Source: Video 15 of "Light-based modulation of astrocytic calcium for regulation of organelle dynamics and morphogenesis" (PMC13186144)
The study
The authors film calcium and organelles in living cultured primary rat cortical astrocytes, alter calcium with lamp light or drugs, and test how organelle transport and astrocyte processes respond.

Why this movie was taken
It is part of a photobleaching test of organelle movement into distal processes. Cells express LAMP1-mCherry (magenta, late endosomes/lysosomes) and the calcium sensor GCaMP6f (green, brighter when calcium rises). Left (-): not treated. Right (+): treated with the calcium chelator BAPTA-AM, 100 µM (1 h according to the related figure). The methods say the same cells were imaged before and after drug treatment. White boxes mark the bleached areas (561-nm laser); the caption does not say when bleaching falls relative to the printed clock. Below each view is a kymograph, a plot of position against time, shown in grey tones. Airyscan Fast imaging, one frame every 0.5 s, clock from 0 to 249 s, played at 30 frames/s. Scale bar 5 µm.

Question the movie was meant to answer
Does chelating calcium affect how late endosomes/lysosomes move in the process and into the bleached region?

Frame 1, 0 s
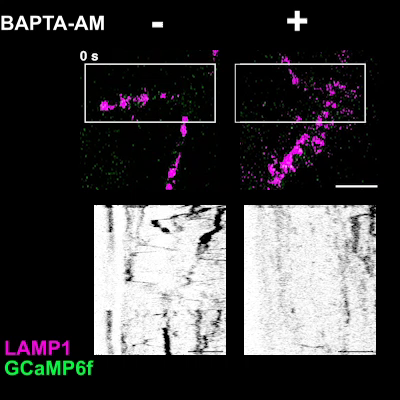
Late endosomes and lysosomes, marked by LAMP1, are lined up along thin distal processes of cultured astrocytes. In such processes, kinesin and dynein are known to carry these organelles along microtubules in both directions, with pauses, supplying degradative capacity and membrane far from the cell body. Bleaching removes fluorescence, not organelles, so bright organelles that later enter the boxed stretch should mostly be arrivals from outside it. BAPTA-AM crosses the membrane, is cleaved by esterases and then buffers cytosolic calcium. The comparison therefore asks whether this traffic depends on calcium, which in other cells can halt organelles through calcium-sensitive adaptors such as Miro on mitochondria.

At 0 s, the untreated process holds separate clusters in single file, several of them inside the box. After BAPTA-AM, LAMP1 organelles are crowded into a thick string just outside the box, with dimmer, scattered ones within it. Labelled organelles in both boxes mean this frame either precedes bleaching or follows incomplete bleaching or early re-entry. GCaMP6f is sparse speckle in both, so no calcium difference can be read. One frame cannot show motion, but the kymographs already preview slanted tracks without the chelator and mostly faint, vertical ones with it, suggesting reduced movement.

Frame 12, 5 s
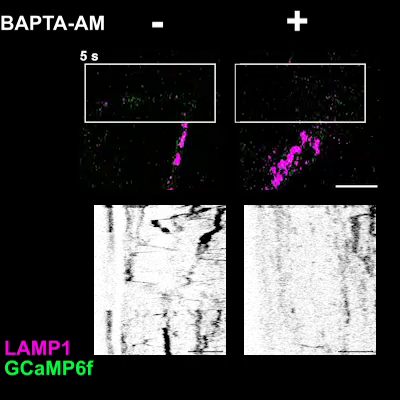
The untreated process is still moving its late endosomes and lysosomes when the laser erases the LAMP1-mCherry in the boxed stretch, between 4 and 5 s. Before that, one organelle separates from the pair at the box edge and enters by about 2 s, while those behind close up toward the box, advancing roughly 1–2 µm by 5 s if I have matched them correctly. That fits motor-driven transport along microtubules with pauses. In the BAPTA-AM-treated cell, the crowded string changes outline but shows no clear net advance, consistent with restrained transport, though crowding could hide individual runs.

The abrupt LAMP1 loss is destroyed fluorophore: the organelles probably remain, now dark. It also takes out some signal just beyond the treated box, so the nearest bright organelles start farther from it. Frame 0 was therefore pre-bleach. Remaining GCaMP6f speckle shows no clear calcium change. Traffic into the box can now be tested from a nearly dark start.

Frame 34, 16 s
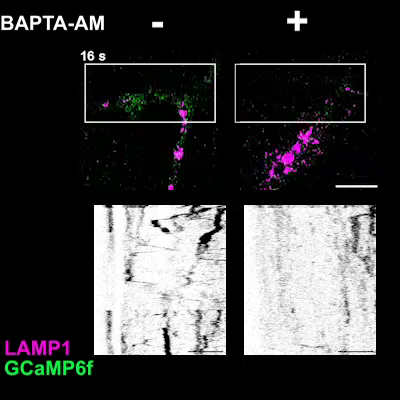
Calcium rises in the untreated process just as its late endosomes and lysosomes begin refilling the bleached stretch. At about 12 s GCaMP6f brightens along the shaft outside the box. It has faded there by 14 s, and by 16 s it is raised in the bleached distal part. This could be one rise spreading outward or two separate local events, probably fed by store release or calcium entry.

The leading LAMP1 cluster is nearly stalled until about 12 s, then reaches the box edge by 14 s and is about 1 µm inside by 16 s. That is roughly 0.5 µm/s, a speed that fits microtubule motors. The next cluster, also within the calcium rise, barely moves, so calcium alone does not set every organelle running, and this single coincidence cannot show cause.

In the BAPTA-AM-treated cell, GCaMP6f shows no comparable rise, as expected if cytosolic calcium is buffered. The crowded string reshuffles without crossing as a group. A few dim LAMP1 spots appear in the box, perhaps small arrivals or incompletely bleached organelles, so movement may not be abolished.

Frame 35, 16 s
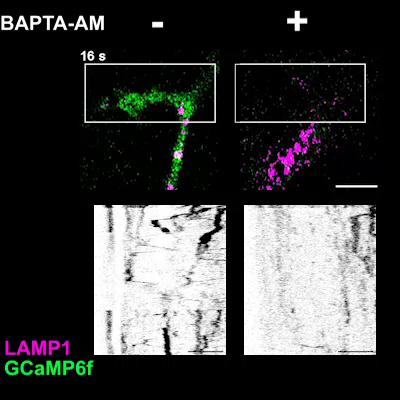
Calcium surges through the whole visible untreated process within about half a second. In the previous frame GCaMP6f was raised mainly in the distal part; now it is much brighter there, fills the roughly 8 µm of shaft outside the box and faintly outlines a side branch. This order makes outward spread from the 12 s shaft event less likely: that was probably a separate, smaller rise, with this one appearing distally first. Passive diffusion of buffered calcium would probably be too slow, so release from the ER or entry across the membrane is probably being recruited along the process.

Late endosomes and lysosomes have hardly responded yet. The leading LAMP1 cluster edges a few tenths of a micrometre further in while the next holds its place, but half a second is too short to judge an effect on motors.

The BAPTA-AM-treated cell shows no such surge. The dim LAMP1 spots in its box flicker, yet they lie where organelles sat before bleaching and keep roughly a quarter of their former signal, so most are probably incompletely bleached organelles rather than arrivals.

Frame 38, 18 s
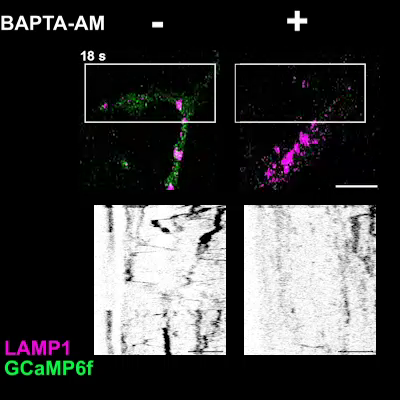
The untreated process is now clearing its calcium. GCaMP6f fades over about 1.5 s, falling furthest in the distal stretch, where the surge appeared first, while the shaft outside the box keeps more signal. The usual route is pumping into the ER by SERCA and export by PMCA and sodium–calcium exchange; the sensor's own slow release of calcium means true calcium probably fell sooner. Such a brief return argues against photobleaching damage having left calcium permanently raised. As it fades, GCaMP6f brightens at a small spot beside the shaft, perhaps a thin neighbouring process responding about 1.5 s late.

The leading LAMP1 cluster keeps moving inward through the peak, about 1 µm at roughly 0.7 µm/s, and slows as it reaches the bend where the process branches. High calcium therefore did not stop its run; the slowing coincides with both falling calcium and the bend. The next cluster and the small one at the box edge stay put, perhaps paused or tethered.

The BAPTA-AM-treated cell shows no comparable calcium transient. Its crowded LAMP1 string stays outside, but a small organelle pulls out ahead of its tip and reaches the box edge, a short directed advance despite the chelator.

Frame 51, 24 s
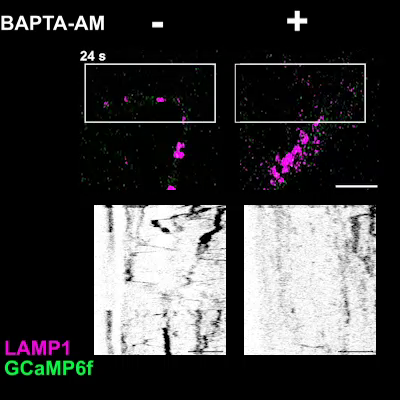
The untreated process now moves late endosomes and lysosomes in both directions, after its calcium surge has ended. The leading LAMP1 cluster waits at the bend until about 22 s, then stretches along the distal arm and is about 2 µm along it by 24 s, at roughly 0.8 µm/s. The small organelle at the box edge leaves the other way from about 20 s, covering some 3 µm to join or sit against the waiting cluster. Such opposite runs fit kinesin and dynein sharing one microtubule track; which motor drives which depends on microtubule polarity, not seen here.

GCaMP6f is near its starting level by about 21 s, so these runs did not need sustained high calcium, although a delayed effect is possible. The pause at the bend may owe as much to the branch point as to falling calcium.

The BAPTA-AM-treated cell shows no calcium surge, yet one small LAMP1 organelle completes a run of about 2 µm at roughly 0.4 µm/s from the string's tip, settling across the box edge by about 21 s. Buffering calcium therefore does not abolish directed movement, though the rest of the string only shifts locally.

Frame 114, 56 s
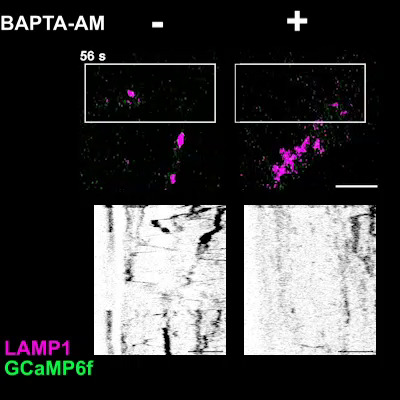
The untreated process keeps exchanging late endosomes and lysosomes by bidirectional transport, now without another calcium surge in view. The leading LAMP1 cluster stalls on the distal arm until about 35 s, backs up roughly 1.8 µm toward the bend, then from about 48 s runs distally some 5 µm at about 0.6 µm/s. Its new path lies slightly to one side, perhaps on another microtubule. Such reversals fit opposing motors taking turns on one cargo.

A small organelle passes the waiting cluster and enters the box between about 29 and 33 s, while another trails away toward the rear; that one is probably the organelle I thought had joined the cluster. The waiting cluster creeps about 1.5–2 µm toward the box after 40 s, and a rear cluster advances, then retreats.

The BAPTA-AM-treated string still reshuffles outside the box, with the organelle that ran ahead of it parked at the box edge. Two small LAMP1 spots stand out inside by 56 s, possibly limited entry, so transport looks restrained rather than absent.

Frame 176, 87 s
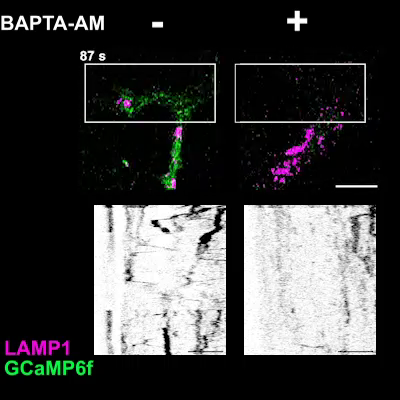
The untreated process fires a second calcium surge. GCaMP6f rises in the shaft at about 86 s, roughly a second before it fills the bend, distal arm and side branch at 87 s, so this event starts proximally, unlike the first. Coming over 80 s after bleaching, it favours recurrent spontaneous signalling, probably ER release or calcium entry, over a direct laser response. A LAMP1-bearing spot beside the shaft also brightens, perhaps a thin neighbouring process joining the event.

Bidirectional transport preceded this surge. The leading LAMP1 cluster waits distally until about 61 s, runs back roughly 3.5 µm by 65 s, reverses for about 1 µm, then continues rearward, dimming, to the bend by about 74 s. Near 79 s a small organelle runs distally along the arm to join others at the cluster's old stop, possibly the same cargo returning. On the shaft, one organelle leaves the rear cluster at 71 s and reaches the waiting cluster by 74 s, at over 1 µm/s.

The BAPTA-AM-treated cell shows no surge, consistent with buffering. Its LAMP1 string loosens and rearranges, with small spots just inside the box but no sustained inward run.

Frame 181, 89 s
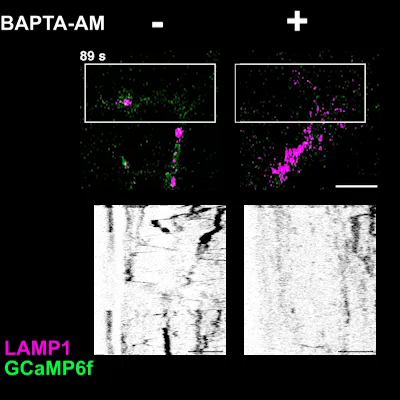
The untreated process is bringing down its second calcium surge much as it did the first. GCaMP6f stays high along the process until about 88 s, then falls steeply, leaving faint signal in the distal arm and a little more along the shaft, still above the starting level. Such recovery implies that calcium pumps and exchangers still work after bleaching, with SERCA refilling the ER probably contributing. The LAMP1-bearing spot beside the shaft brightens as the main process dims, as it did after the first surge, so a neighbouring process may respond late rather than not at all.

Late endosomes and lysosomes stay parked through the fall: the distal-arm cluster, the one at the box edge and the rear one all hold position. During the first surge one cluster ran, so calcium does not impose a single immediate response; motor engagement or tethering of each organelle may matter more.

The BAPTA-AM-treated cell shows no surge. Its LAMP1 string looks fuller and more small spots appear inside the box, but they shift between frames without a traceable run, so entry is unproven.

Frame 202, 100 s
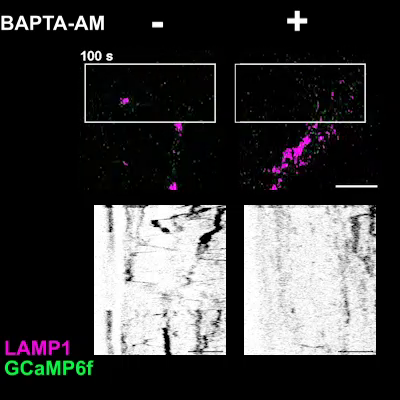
The untreated process prolongs its second calcium episode in pulses. GCaMP6f rebounds in the distal arm at about 90 s and in the shaft about half a second later, partly fades, rises again around 96 s and is near baseline from 98 s. The episode looks oscillatory, probably from repeated ER release and SERCA reuptake or pulsed calcium entry, although frame-to-frame display flicker may exaggerate the dips. The first pulse began in the shaft and this one in the arm, so more than one site can probably start a rise.

Late endosomes and lysosomes mostly creep through these pulses, with one exception: a piece leaves the box-edge LAMP1 cluster at about 90 s and runs some 4 µm back along the shaft to the rear cluster by 94–95 s, at nearly 1 µm/s, while calcium is raised. The rest of the box-edge cluster advances about 0.7 µm in 11 s to touch the bleached stretch, and the distal-arm cluster stays parked. Each organelle again behaves on its own, mobile or tethered.

The BAPTA-AM-treated cell shows no matching pulses. Its LAMP1 string loosens and regroups without a sustained inward run.

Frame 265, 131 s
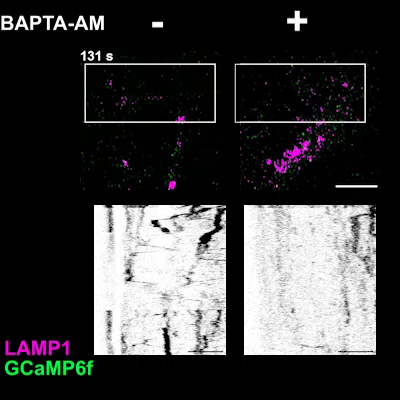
The untreated process is redistributing late endosomes and lysosomes beyond the bend. After a brief, weaker calcium rise confined mainly to the distal arm at about 102 s, GCaMP6f stays near baseline, so this reshuffling needs no ongoing surge. The distal-arm LAMP1 cluster stays parked until about 126 s, then most of it runs back toward the bend, about 4 µm by 131 s at roughly 0.8 µm/s, fading as it goes and leaving a small organelle behind. That fits a long-tethered cargo whose motors re-engage rearward, with the fading from dispersal or loss of focus. Another small organelle farther out persists from about 121 s.

The box-edge cluster shrinks by 115 s, probably losing members to other runs or focus, and its remainder advances only about 1 µm over 31 s. The rear cluster splits and regroups.

The BAPTA-AM-treated LAMP1 string becomes more compact without entering the box. One small organelle deep inside creeps about 1 µm farther out between roughly 100 and 112 s, then parks. It had either entered earlier or kept some label through the bleach.

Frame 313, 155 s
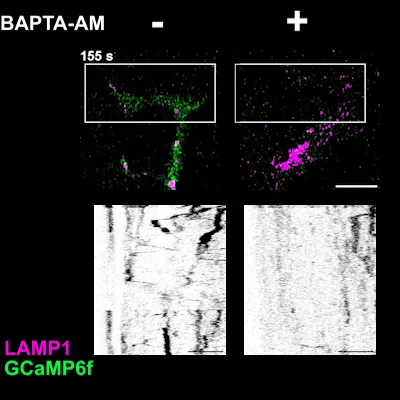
The untreated process launches a third calcium surge at about 155 s, nearly 70 s after the second episode began, which strengthens the case for recurrent spontaneous signalling. GCaMP6f rises first around the LAMP1 spot beside the shaft and in the shaft itself, then about half a second later in the bend, distal arm and side branch, so the event again starts proximally. A faint strand links the spot to the base of the shaft, which revives my earlier idea that a thin neighbouring process or side branch shares the event.

Late endosomes and lysosomes return to the bleached stretch before this surge. The box-edge LAMP1 cluster is gone by 135 s and the arm is almost empty at 143 s. Small organelles reappear from 147 s, and by 151 s a cluster sits near the bend and another spot on the shaft. These may be new arrivals or organelles coming back into focus, as the far distal spot fades and returns in place. The rear cluster stays parked, probably tethered.

The BAPTA-AM-treated cell shows no surge. Its string regroups without advancing, and a small spot inside the box stays near its earlier position.

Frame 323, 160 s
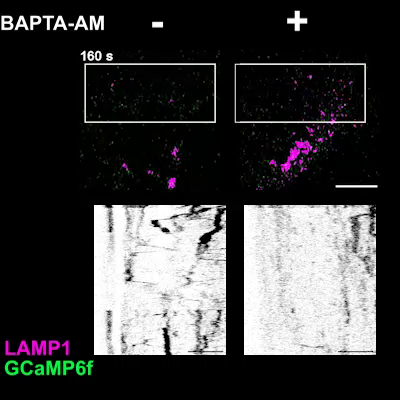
The untreated process clears its third calcium surge. GCaMP6f stays high to about 156 s, then fades over 3–4 s to near baseline, slower than the 1.5 s declines I described before. Release or entry may therefore taper off while SERCA, PMCA and exchangers remove calcium. Signal lingers longest in the shaft near the rear cluster. Beside the shaft, GCaMP6f around the LAMP1 spot falls within about a second, so if that neighbouring process shared the event, it recovered sooner.

Late endosomes and lysosomes again respond individually: the shaft cluster elongates and slips about 1 µm away from the box, the rear one stays parked, and the organelle at the bend shifts back and forth, ending fainter and perhaps 1 µm farther distally. The distal-arm spot is lost by 160 s, through departure or loss of focus. Opposing motors and local tethering explain this better than one calcium-set stop signal.

The BAPTA-AM-treated cell shows no surge. Its LAMP1 string loosens toward the box edge, without a traceable inward run.

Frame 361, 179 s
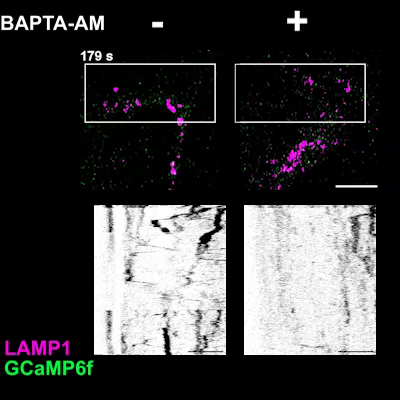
The untreated process adds a second pulse to its third calcium episode. GCaMP6f had been back at baseline for 2–3 s when it rebounds through the shaft, bend and then distal arm from about 163 s; it mostly fades by 167 s and is near baseline at 170 s. As in the second episode, this suggests pulsed ER release or calcium entry between bouts of clearance. GCaMP6f around the LAMP1 spot beside the shaft, and along its strand to the shaft base, brightens about a second later, by 164–165 s, which supports a shared but delayed event.

Late endosomes and lysosomes then reappear between 173 and 176 s, several at once along the distal arm and at the bend. As the spot beside the shaft fades at the same time, refocusing probably explains much of this apparent refilling. Genuine transport follows: the bend cluster moves about 1.5 µm distally by 179 s, roughly 0.5 µm/s, with another behind it, both at near-baseline calcium.

The BAPTA-AM-treated cell shows no surge. Its string reshuffles outside the box, while two spots inside recur near the same places, probably stationary organelles.

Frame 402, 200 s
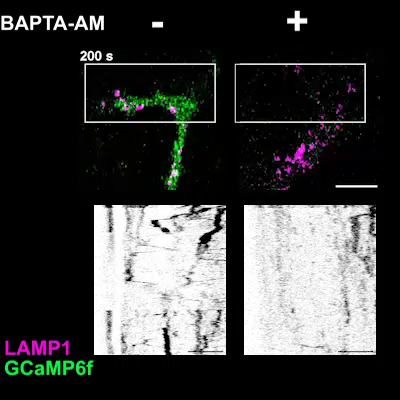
The untreated process refills the bleached stretch between calcium episodes, then launches a fourth surge. The leading LAMP1 cluster runs from the bend about 3.5–4 µm along the distal arm by 186 s, at roughly 0.5 µm/s, then parks beside small organelles already there. The box-edge cluster first slips slightly backward and waits until about 189 s, then advances about 2 µm into the box by 200 s. GCaMP6f is near baseline until at least 196 s, so neither departure needed a local surge. The second cluster's separate start suggests each organelle switches between motor engagement and tethering; the rear cluster barely moves.

By 200 s GCaMP6f fills the shaft, bend, arm and, faintly, the side branch, about 45 s after the third episode began. The intervals are irregular, as expected for spontaneous release or entry.

The BAPTA-AM-treated cell shows no surge. Its LAMP1 string loosens, with spots straddling the box edge, perhaps slow entry, but without a traceable run.

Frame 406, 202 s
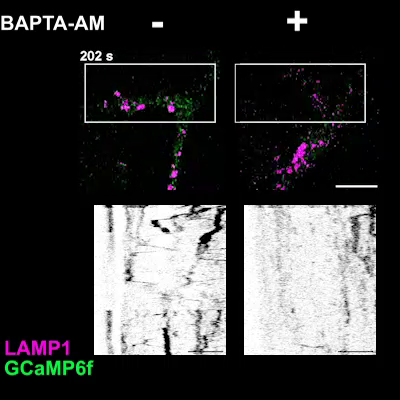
The untreated process is clearing its fourth calcium surge. GCaMP6f stays high along the shaft and arm until about 201 s, then falls steeply to a weak remnant by 202 s, strongest at the bend. Calcium may linger at this junction because release or entry continues there or because its larger volume clears more slowly. The side branch rose with the main process and fades with it or slightly later, so the surge reached it without a measurable delay. Since two earlier episodes rebounded, this may be only a dip.

Late endosomes and lysosomes hold position. The LAMP1 cluster that has just entered the box shifts only about 0.3 µm, and those on the arm and at the rear stay parked. Its pause could be a calcium effect, but a cluster kept running through the first surge, and ordinary motor pauses are as likely.

The BAPTA-AM-treated cell shows no surge. Its string compacts locally, and a spot recurring inside the box makes no inward track.

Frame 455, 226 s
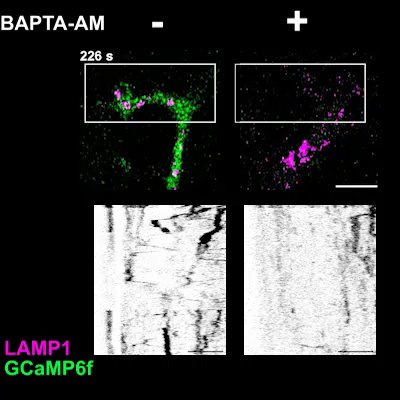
The untreated process fires two more calcium surges in this interval. After GCaMP6f returns to baseline from about 203 to 206 s, a full rebound lights the shaft, bend, arm and side branch at 206 s, stays high for about 2.5 s and clears by 211 s, nearly as strong as the surge before it. The fourth episode therefore came in two pulses, like the third. GCaMP6f then stays near baseline until a fifth episode erupts at 226 s, about 20 s after that pulse. Shaft, bend and arm light up together, with signal fanning around the distal LAMP1 clusters, probably from renewed ER release or calcium entry.

Late endosomes and lysosomes stay mostly parked through both surges and the quiet stretch between. The cluster that entered the box shifts under 1 µm, largely across the process, and the arm and rear clusters hold position. A pause that spans high and low calcium suggests tethering or idle motors rather than a stop that needs sustained high calcium.

The BAPTA-AM-treated cell shows no surge. Its string divides into clumps, and LAMP1 spots recur just inside the box at 218 and 226 s, possibly slow entry, without a traceable run.

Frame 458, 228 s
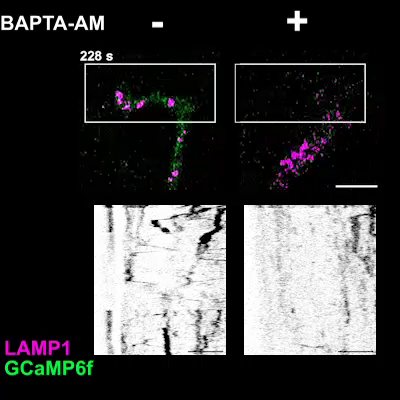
The untreated process is clearing its fifth calcium surge. GCaMP6f falls along the whole process together: by 228 s shaft, bend and distal arm are all down to about a quarter to a third of their rise. The arm looks dimmer throughout because it rose less, not because it cleared sooner; relative to its own peak it falls no faster than the shaft. Calcium removal therefore appears similar along thick and thin parts, or the sensor's own slow calcium release sets the pace everywhere. A rebound is still possible.

Late endosomes and lysosomes do not restart as calcium falls: the LAMP1 clusters on the arm, inside the box and at the rear hold position to within a few tenths of a micrometre. Small organelles in the upper shaft become distinct as GCaMP6f fades, so most were probably masked by its signal rather than newly arrived.

The BAPTA-AM-treated cell shows no surge. Its string breaks into smaller clumps without net advance, and the LAMP1 spots just inside the box recur nearly in place, which over this short interval favours paused organelles over ongoing entry.

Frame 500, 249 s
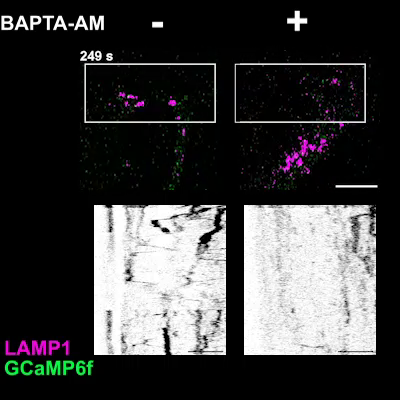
The untreated process fires a sixth calcium episode, again in two pulses. GCaMP6f brightens around the LAMP1 spot beside the shaft by 238 s, just before the whole process lights up at 239 s, again hinting at coupling. It falls by about 243 s, rebounds at 244 s, flickers up once more near 246 s and is still fading at the end. If closely spaced pulses are grouped, episodes have come closer together, from about 70 s apart to 13 s, perhaps through sensitised ER release, store loading or accumulating imaging light.

The long-parked rear cluster leaves away from the box from about 231 s, before this surge, at roughly 0.2–0.3 µm/s. Small LAMP1 organelles creep toward the box, and one is probably inside by 249 s. The bend and arm clusters stay, so motor engagement or tethering still appears organelle-specific.

The BAPTA-AM-treated cell ends without a surge, and its string never crosses as a group. Inside its box, however, one organelle runs about 4 µm distally between 232 and 239 s, at roughly 0.5 µm/s, then parks, and a fainter one moves in along another branch to meet it. Directed transport is therefore restrained, not arrested, although different starting crowding limits the comparison.

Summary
Astrocytes carry late endosomes and lysosomes through thin processes, probably with kinesin and dynein sharing microtubules. In the untreated process, bleaching between 4 and 5 s darkened LAMP1 in the boxed stretch. A LAMP1 cluster entered by 16 s and was about 2 µm along the distal arm by 24 s, while a smaller organelle ran the opposite way. Runs at about 0.4–0.9 µm/s, pauses and reversals followed. By 249 s LAMP1 in the box had regained roughly half its starting signal, but much of that came in one step at 173–176 s, probably refocusing.

The same process fired six calcium episodes, beginning near 16, 86, 155, 198, 226 and 239 s. Each probably reflects ER release or calcium entry, followed by clearance; the second, third, fourth and sixth came in two or more pulses, the fourth rebounding fully at 206 s. Organelles ran, paused or stayed parked largely independently of these surges.

After BAPTA-AM, GCaMP6f showed no surge. Crowded LAMP1 organelles mostly reshuffled outside the box, but one ran to the box edge at 15–21 s and another ran about 4 µm inside the box at 232–239 s.

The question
Partly. Calcium chelation accompanies fewer directed runs and weaker refilling. LAMP1 in the untreated box returns to about 15% of its pre-bleach level by 25 s and about 55% by the end; the treated box rises only from about 3% to 12%. The kymographs agree: many slanted tracks without BAPTA-AM, mostly faint vertical ones with it, apart from short slanted tracks early and late. Motion is reduced, not abolished.

The movie cannot establish cause. It shows one example per condition, with different process shape and crowding. The study's DMSO companion movie (Video 14) also urges caution: its untreated box stays below about 6% for 200 s, its DMSO-treated box never passes about 20%, and that DMSO-treated process shows no calcium surge either. Refilling and surges thus vary widely without a chelator. Untreated runs at low calcium, around 24 and 186 s, suggest that resting calcium may suffice, or that BAPTA-AM acts indirectly.

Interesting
1. The untreated process's calcium activity became more frequent: grouped episodes began at roughly 70, 69, 43, 28 and 13 s intervals, and five separate surges fell in the last 51 s. Release sites may become sensitised, or imaging light may drive the cell, as the study uses lamp light to alter calcium. The increase is clear in this process, the exact intervals depend on grouping, and the cause is unknown; the untreated process of Video 14 fired only twice. Vary laser dose, omit bleaching, and block IP3 receptors, which the study reports are needed for its lamp-induced signals.

2. Neighbouring organelles behaved differently within one surge: at 16–18 s one LAMP1 cluster ran while the next stayed put, and at 90–95 s one piece ran rearward while its parent cluster crept. Motor engagement or tethering may therefore be set on each organelle. I am moderately confident. Track many organelles against local calcium, with motor, adaptor or ER-contact markers.

3. Surges started in different places. GCaMP6f rose first beyond the box edge at 16 s and in the distal arm at 90 s, but in the shaft at 86, 155 and 198 s, leading by about 0.5–2 s; at 102 s the rise was mainly confined to the arm. Several release or entry sites along one process could explain this. I have moderate confidence, as leads of one frame are at the limit of timing. Image faster along a line, and map ER or IP3-receptor clusters.

